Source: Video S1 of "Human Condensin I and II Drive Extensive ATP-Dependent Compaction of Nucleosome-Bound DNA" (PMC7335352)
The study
The authors purify the two human condensin complexes, which are SMC protein machines involved in chromosome organization, and use single-molecule fluorescence (TIRF) imaging of DNA in a flow cell to test how they act on DNA.

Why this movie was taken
It is an example from the single-tethered DNA curtain assay. There are no cells. One lambda DNA molecule (48,502 bp), stained with YOYO1 (white, reports DNA), is fixed at one end to a lipid bilayer at a chromium barrier (top) and stretched by buffer flow, with its other end free (bottom). Unlabeled, so invisible, recombinant human condensin I (15 nM in this assay) is injected with 4 mM ATP at 37°C. Left, narrow panel: the DNA molecule over time. Right: a kymograph of the same molecule (vertical, position; horizontal, time), shown whole from the first frame. Frames are 5 s apart; the printed clock runs from 0 to 505 s. Scale bars: vertical 2 µm, horizontal 60 s.

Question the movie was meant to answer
Does the length or the brightness distribution of the DNA change in the presence of condensin I and ATP, and if so where and when?

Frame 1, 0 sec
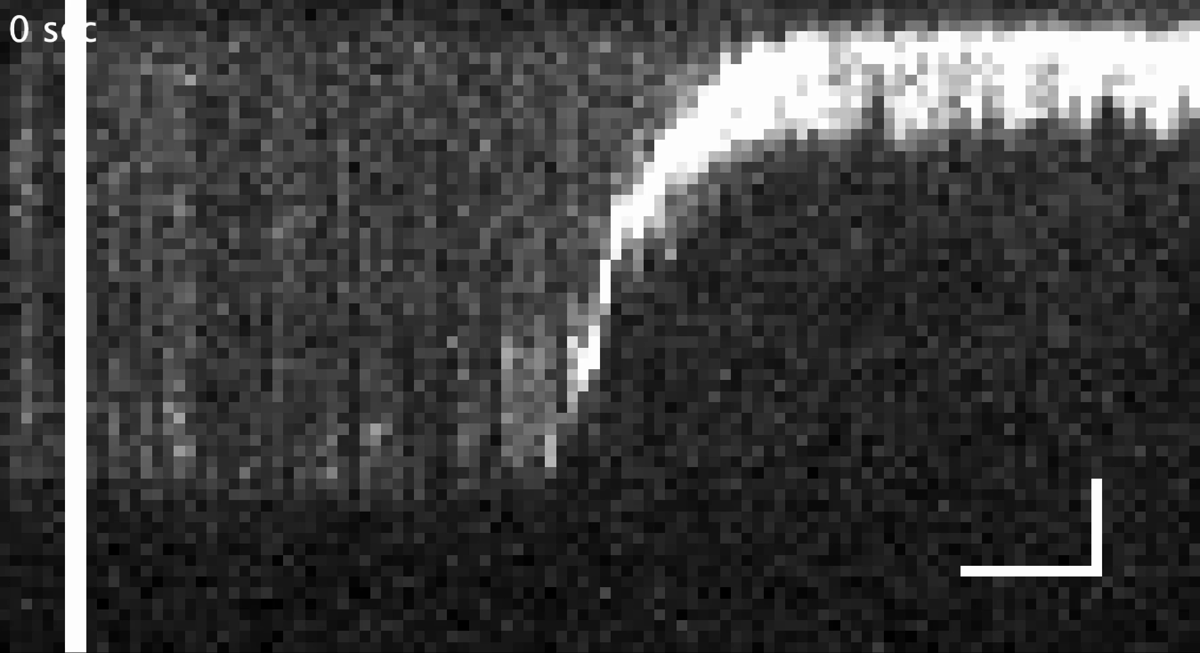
The system is a single lambda DNA molecule, anchored by one end to a lipid bilayer at the barrier and held out by buffer flow, with its other end free. Drag works against the DNA's tendency to coil, so end-to-end length reports how much DNA has been gathered up. YOYO1 brightness per unit length reports how densely the DNA is packed, but also how close it lies to the surface, because TIRF illumination weakens steeply with height. Condensin I is an ATP-driven SMC complex. Other single-molecule work shows that condensins can extrude DNA loops, which would pull in the free end and concentrate the stain, but the unlabelled protein cannot be seen here. The experiment asks whether condensin I with ATP shortens DNA against the flow, and where along the molecule compaction begins.

At time zero the DNA is extended and uncompacted: faint, patchy stain reaches about 9 µm from the tether (up to 10 µm, because the scale bar leaves roughly 10% uncertainty in every distance here), just over half the roughly 16 µm contour length of unstained lambda DNA, with no persistent bright cluster. The patchiness probably reflects thermal motion and a weak signal rather than bound condensin. The kymograph, already shown whole in this frame, indicates that this state lasts about 200 s before the DNA shortens and brightens from its free end. That delay might reflect protein arrival or loading, but neither is visible.

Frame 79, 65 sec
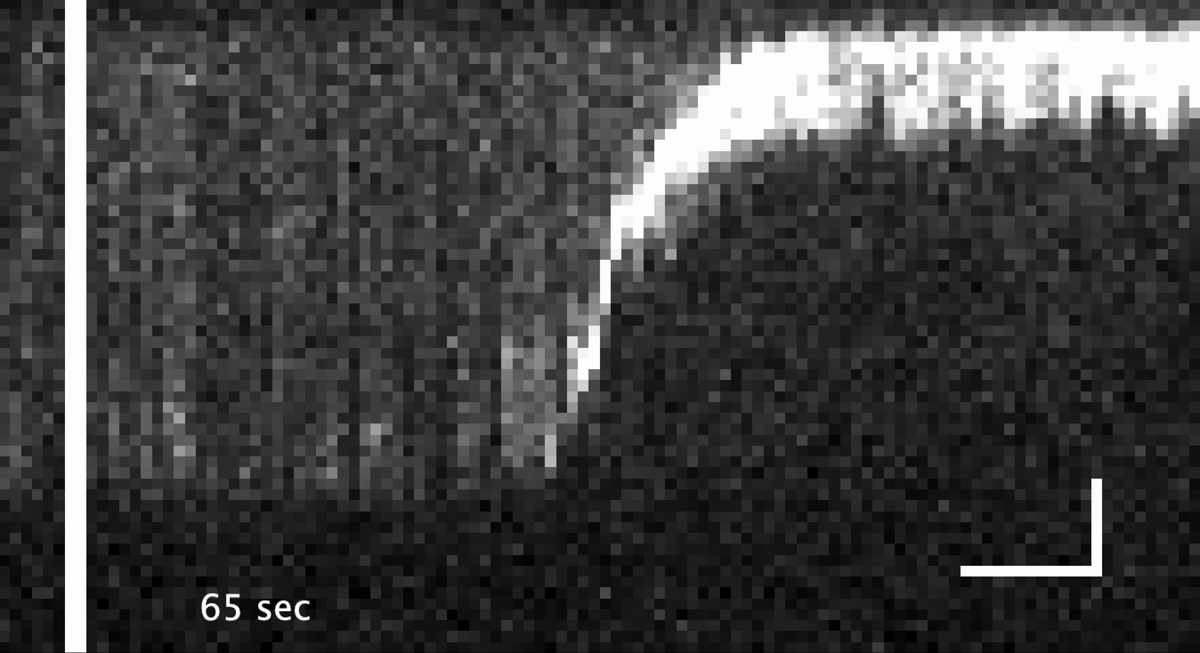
The DNA stays uncompacted through the first 65 s: its free end keeps roughly the same reach from the tether, and no lasting YOYO1 cluster forms anywhere along it. Flow drag therefore still sets the molecule's length, and any condensin already present is not gathering enough DNA to measure.

The main fluctuation is a brightening along the whole molecule at 35–45 s, strongest toward the free end, followed by a dip to less than half that signal at 55 s and recovery by 65 s, all without the DNA shortening. A molecule of fixed length cannot gain and lose dye that fast, so it is probably moving toward and away from the surface, in and out of the strongest TIRF illumination. Tension in flow-stretched DNA is lowest at the free end, so that end can also coil and fluctuate most. A brief, failed condensin event at that end cannot be excluded, but nothing here requires one. The quiet period fits either protein still arriving or complexes bound but not yet productively engaged; the movie cannot separate these.

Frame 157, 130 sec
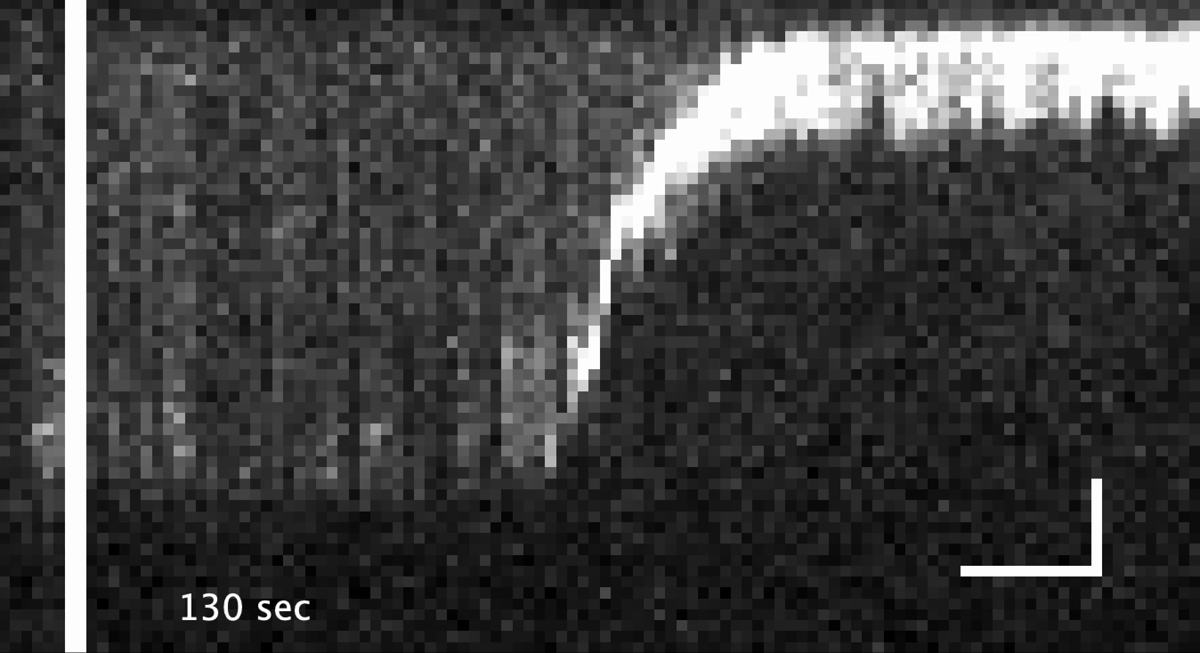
The DNA is still uncompacted at 130 s: its free end stays about as far from the tether as at 65 s, so flow drag still outweighs any gathering of DNA by condensin. The molecule's outer part fluctuates instead. YOYO1 signal there is low at 80 s, modestly raised from about 95 to 110 s, low again at 120 s, and up once more at 125–130 s, when it forms a small bright patch close to the free end.

The 130 s patch comes without any shortening and lies to one side of the molecule's usual line. The free end probably coiled briefly, or moved nearer the surface where TIRF illumination is stronger, as suggested for the brightening near 40 s. Its recurrence near the free end fits the low tension there. In other work, loop extrusion by condensin stalls at roughly 0.2–0.5 pN [PMC7316503; PMC10132971], so this slack region would also be the easiest place for a loop to start. A short-lived condensin-held loop is therefore possible, but the unlabelled protein leaves that untested.

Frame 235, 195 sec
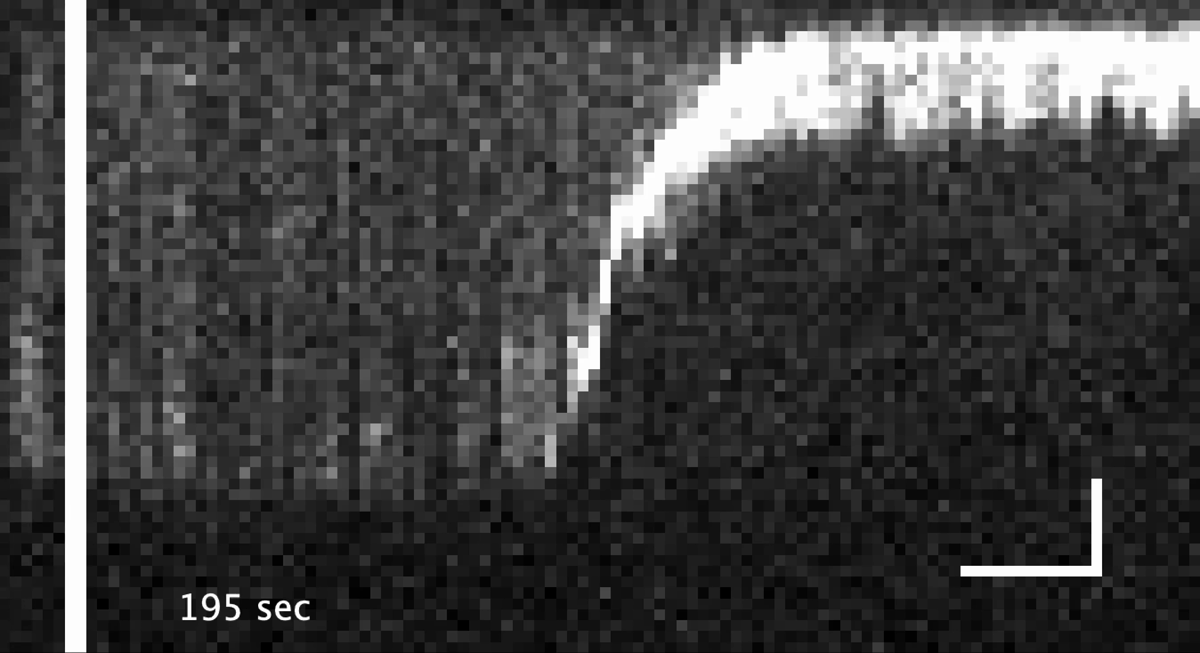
The DNA is still at full extension at 195 s, but its outer, low-tension part has become markedly brighter. From 140 to 165 s the molecule is quiet. A patch of YOYO1 then appears near the free end at 170–175 s and is gone by 185 s, like the earlier flickers. At 190 s the stain rises again, abruptly and more strongly, along roughly the outer 3 µm, and it is still raised at 195 s, with the end about 9 µm from the tether.

This second brightening covers a longer stretch than any earlier one. Condensin may be engaging there, holding a few small loops or bridges. However, gathered DNA should shorten the molecule or thin the stain elsewhere, and neither happens: by 195 s the tether-side stain is slightly brighter too, and the molecule's total signal is about one and a half times its usual level. Redistribution of the same stained DNA cannot produce that, so at least part of the rise probably reflects DNA held closer to the surface, where TIRF illumination is stronger. The frames cannot show whether condensin causes it.

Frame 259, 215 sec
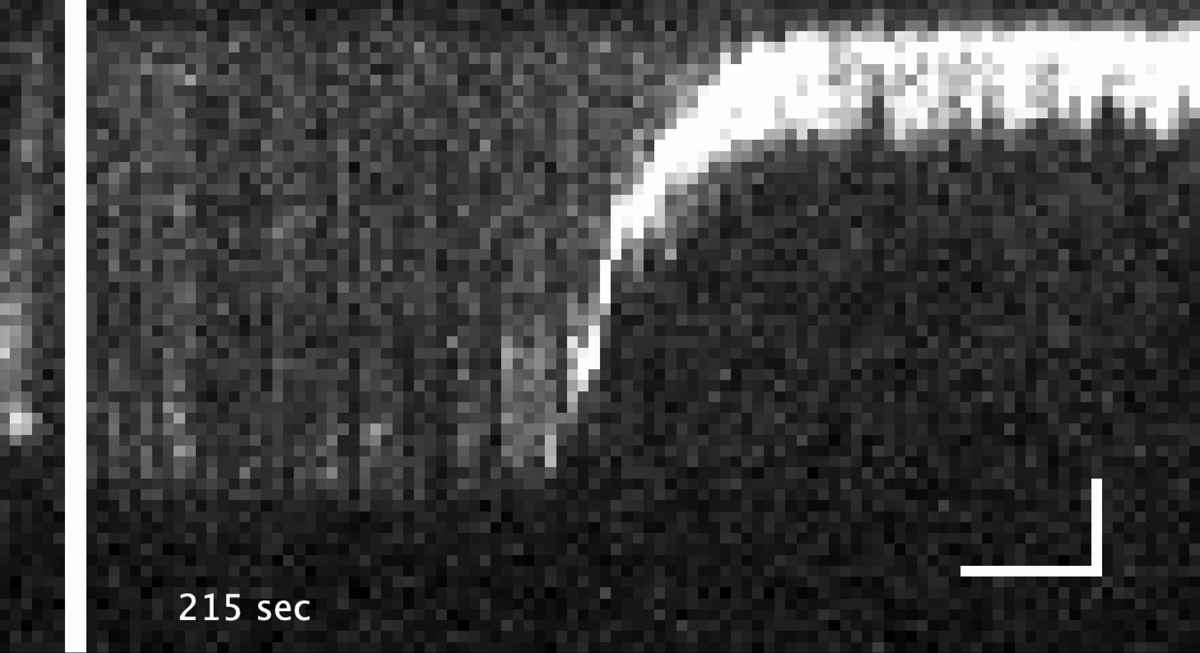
Compaction now appears to begin at the free end. At 200–205 s the DNA still reaches about 9 µm while its YOYO1-bright outer segment fluctuates. At 210 s that diffuse signal fades and stain concentrates at the tip. By 215 s the tip is a compact bright spot drawn in by roughly 0.6 µm, with a second, looser dense patch about 2 µm nearer the tether. Shortening together with concentrated stain points to DNA being gathered, unlike the earlier flickers. Brightness alone would not: the tether-side DNA also brightens between 210 and 215 s, and the molecule's total signal is about twice its usual earlier level, so part of the rise is probably DNA lying nearer the surface.

Condensin probably engaged where drag tension is lowest, reeling DNA into one or more loops. At the molecule's average extension, 0.6 µm holds about 3 kb, so gathering it in 5 s would match the averages of about 0.6 kb/s for yeast condensin and 0.5–1 kb/s for human cohesin reported elsewhere [PMC10132971]. Bridging between bound complexes could also condense the end, and two patches do not prove two complexes. The outer segment has also swung sideways, so the kymograph's dim gap near this time probably reflects DNA leaving its sampling line, not loosening.

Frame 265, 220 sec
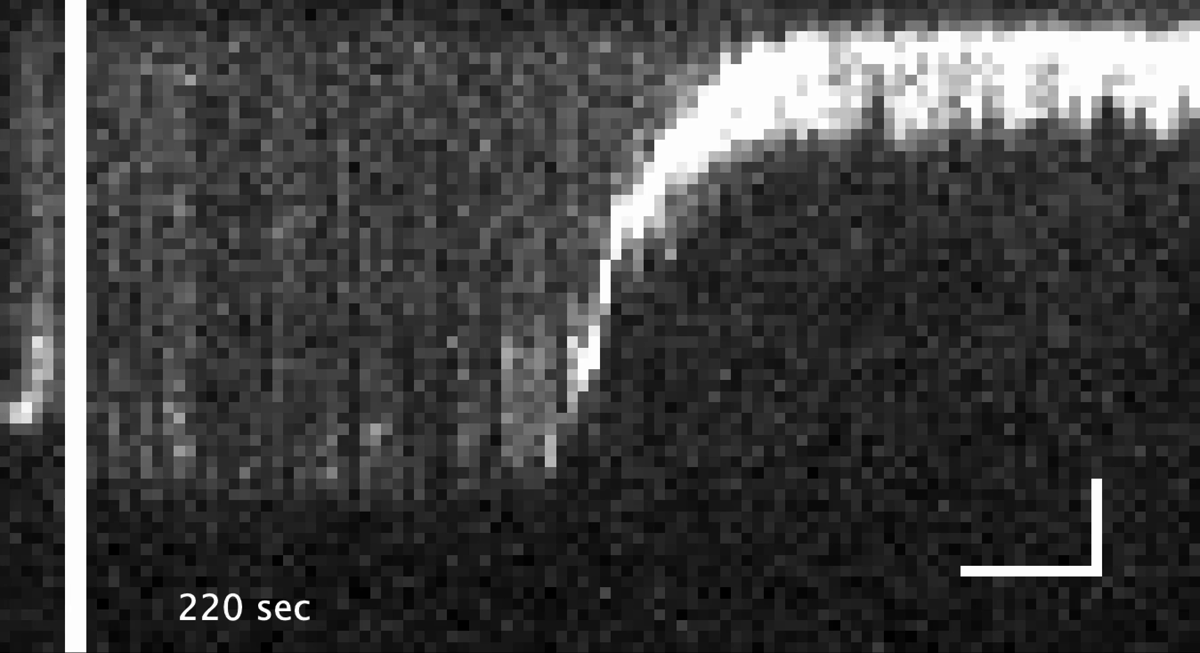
Compaction continues at the free end, and the gathered DNA now forms one dense outer segment instead of two separated patches. The YOYO1-bright tip stays condensed but retreats only about 0.2 µm, close to the measurement limit, so most of this interval's change is redistribution. The patch that lay about 2 µm from the tip is now roughly 1 µm away and joined to it by bright stain, while the tether-side DNA remains thin and extended.

If it is the same patch, two condensin-held clusters may be drawing together as the DNA between them is reeled in; bridging between complexes could do the same. A loop newly growing beside the tip, with the first patch relaxing, is also possible. The dense tip still lies to one side, so the kymograph catches mainly the inner part and slightly overstates shortening here. Persistence of the dense state over 10 s argues against another thermal flicker.

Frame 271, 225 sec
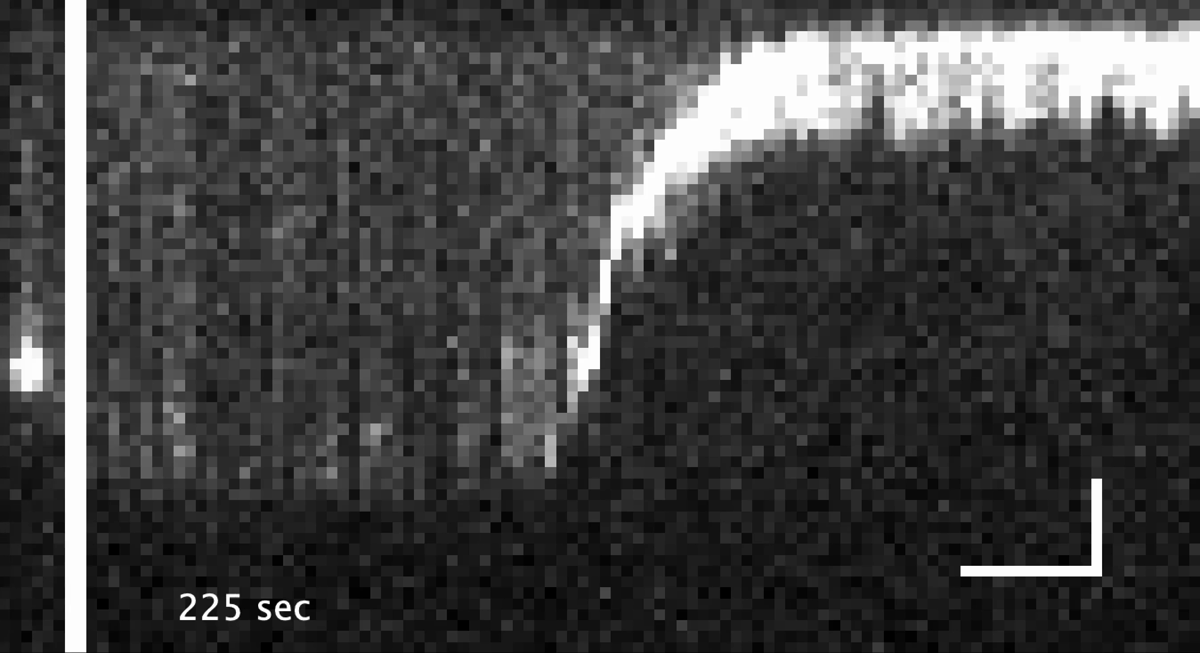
Compaction speeds up as the dense outer segment collapses into a single cluster at the free end. The DNA tip retreats about 0.65 µm, to roughly 7.5 µm from the tether, while the inner edge of the strongly stained region hardly moves. The tip has therefore been drawn up onto the inner patch, and the two now form one much brighter body about 1 µm long. This favours the earlier idea that two gathered regions were closing on each other.

Condensin is probably reeling in the DNA between them, although bridging between complexes could also fuse the clusters. Because this DNA was already bunched, the fully extended conversion of about 5 kb/µm probably underestimates how much was gathered. Closeness to the surface may add some brightness. Fainter stain tapers from the cluster toward the tether, perhaps DNA starting to be taken up, while the rest stays thin and extended.

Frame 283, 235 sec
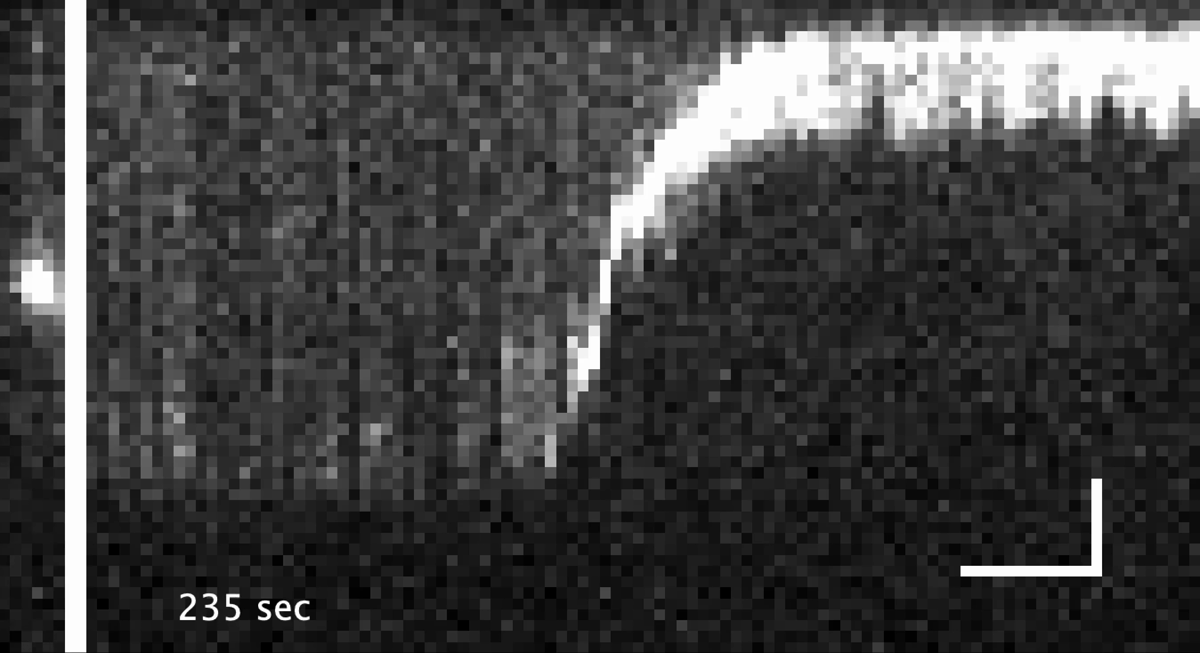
Compaction now draws on the tether-side DNA: the whole cluster moves toward the tether, its inner edge as well as its tip, whereas in the previous step only the tip closed up. The dense YOYO1 body stays single and retreats about 0.4 µm by 230 s, then a further 1.3 µm or so by 235 s, leaving the tip about 5.7 µm from the tether.

Condensin is probably reeling the stretched inner segment into the cluster. At the molecule's average extension, the faster step would take up roughly 7 kb, or about 1.4 kb/s. That is more than twice the average of about 0.6 kb/s reported for yeast condensin [PMC10132971], so several complexes may be acting together; but condensin-dependent loops in frog-egg extract initially grow at about 2.4 kb/s [PMC7316503], so the rate alone does not require it. Some shortening could instead be elastic: a compact cluster feels less total flow drag, letting the remaining tether slacken, and lower tension would favour further extrusion. Bridging could also recruit DNA. The cluster does not clearly lengthen, but its signal is saturated, so uptake cannot be measured from brightness.

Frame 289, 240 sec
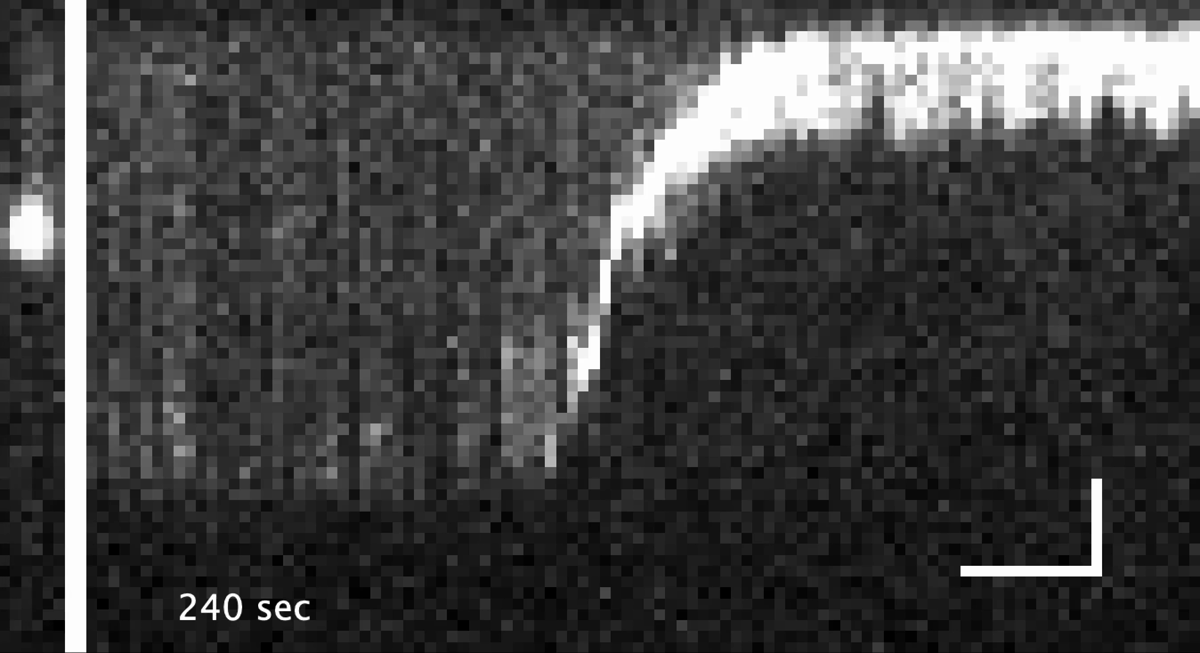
Compaction continues into the tether-side DNA: the whole cluster advances again. Its tip retreats about 0.9 µm, to roughly 4.8 µm from the tether, while its inner edge advances slightly more, about 1.2 µm. Just over half the original extension remains.

The YOYO1-dense body is therefore longer by 0.2–0.3 µm and a little wider. Condensin reeling DNA into the cluster would enlarge it in this way, whereas elastic recoil alone would move it without enlarging it. The change is close to the resolution limit, however, and saturation or movement closer to the surface could exaggerate it, so it is only weak evidence of uptake and slackening is not excluded. At the average extension, the tip's retreat takes up about 5 kb, or 1 kb/s, a rate one fast complex or several could achieve. Bridging remains possible. The DNA between cluster and tether is still faint and extended, with no second dense cluster, so gathering remains confined to the free-end side.

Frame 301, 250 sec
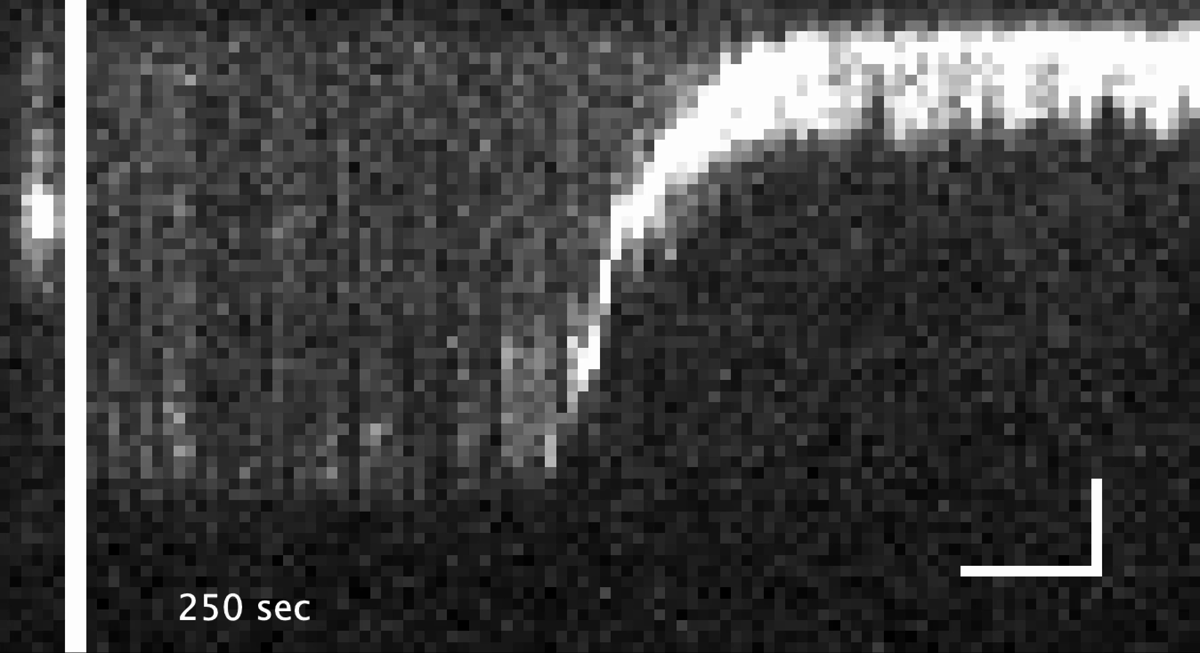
Gathering toward the tether slows sharply, and the condensed DNA loosens at its edges rather than retreating as one compact body. The dense core shifts only 0.2–0.4 µm by 245 s and then nearly stays put, against about 0.9 µm in the 5 s before 240 s. A fainter YOYO1-stained tail now extends about 1 µm downstream, reaching beyond the former tip, so overall length has stopped falling. The tail persists through both time points, and is probably a flow-extended loop or free end slipping or trailing from the cluster; condensin could still hold its base.

On the tether side, stain strengthens over roughly 1 µm next to the core, where condensin may be gathering more DNA, although slackening or movement nearer the surface would look similar. Extrusion stalling, partial release or rearrangement among several complexes could explain the slowdown.

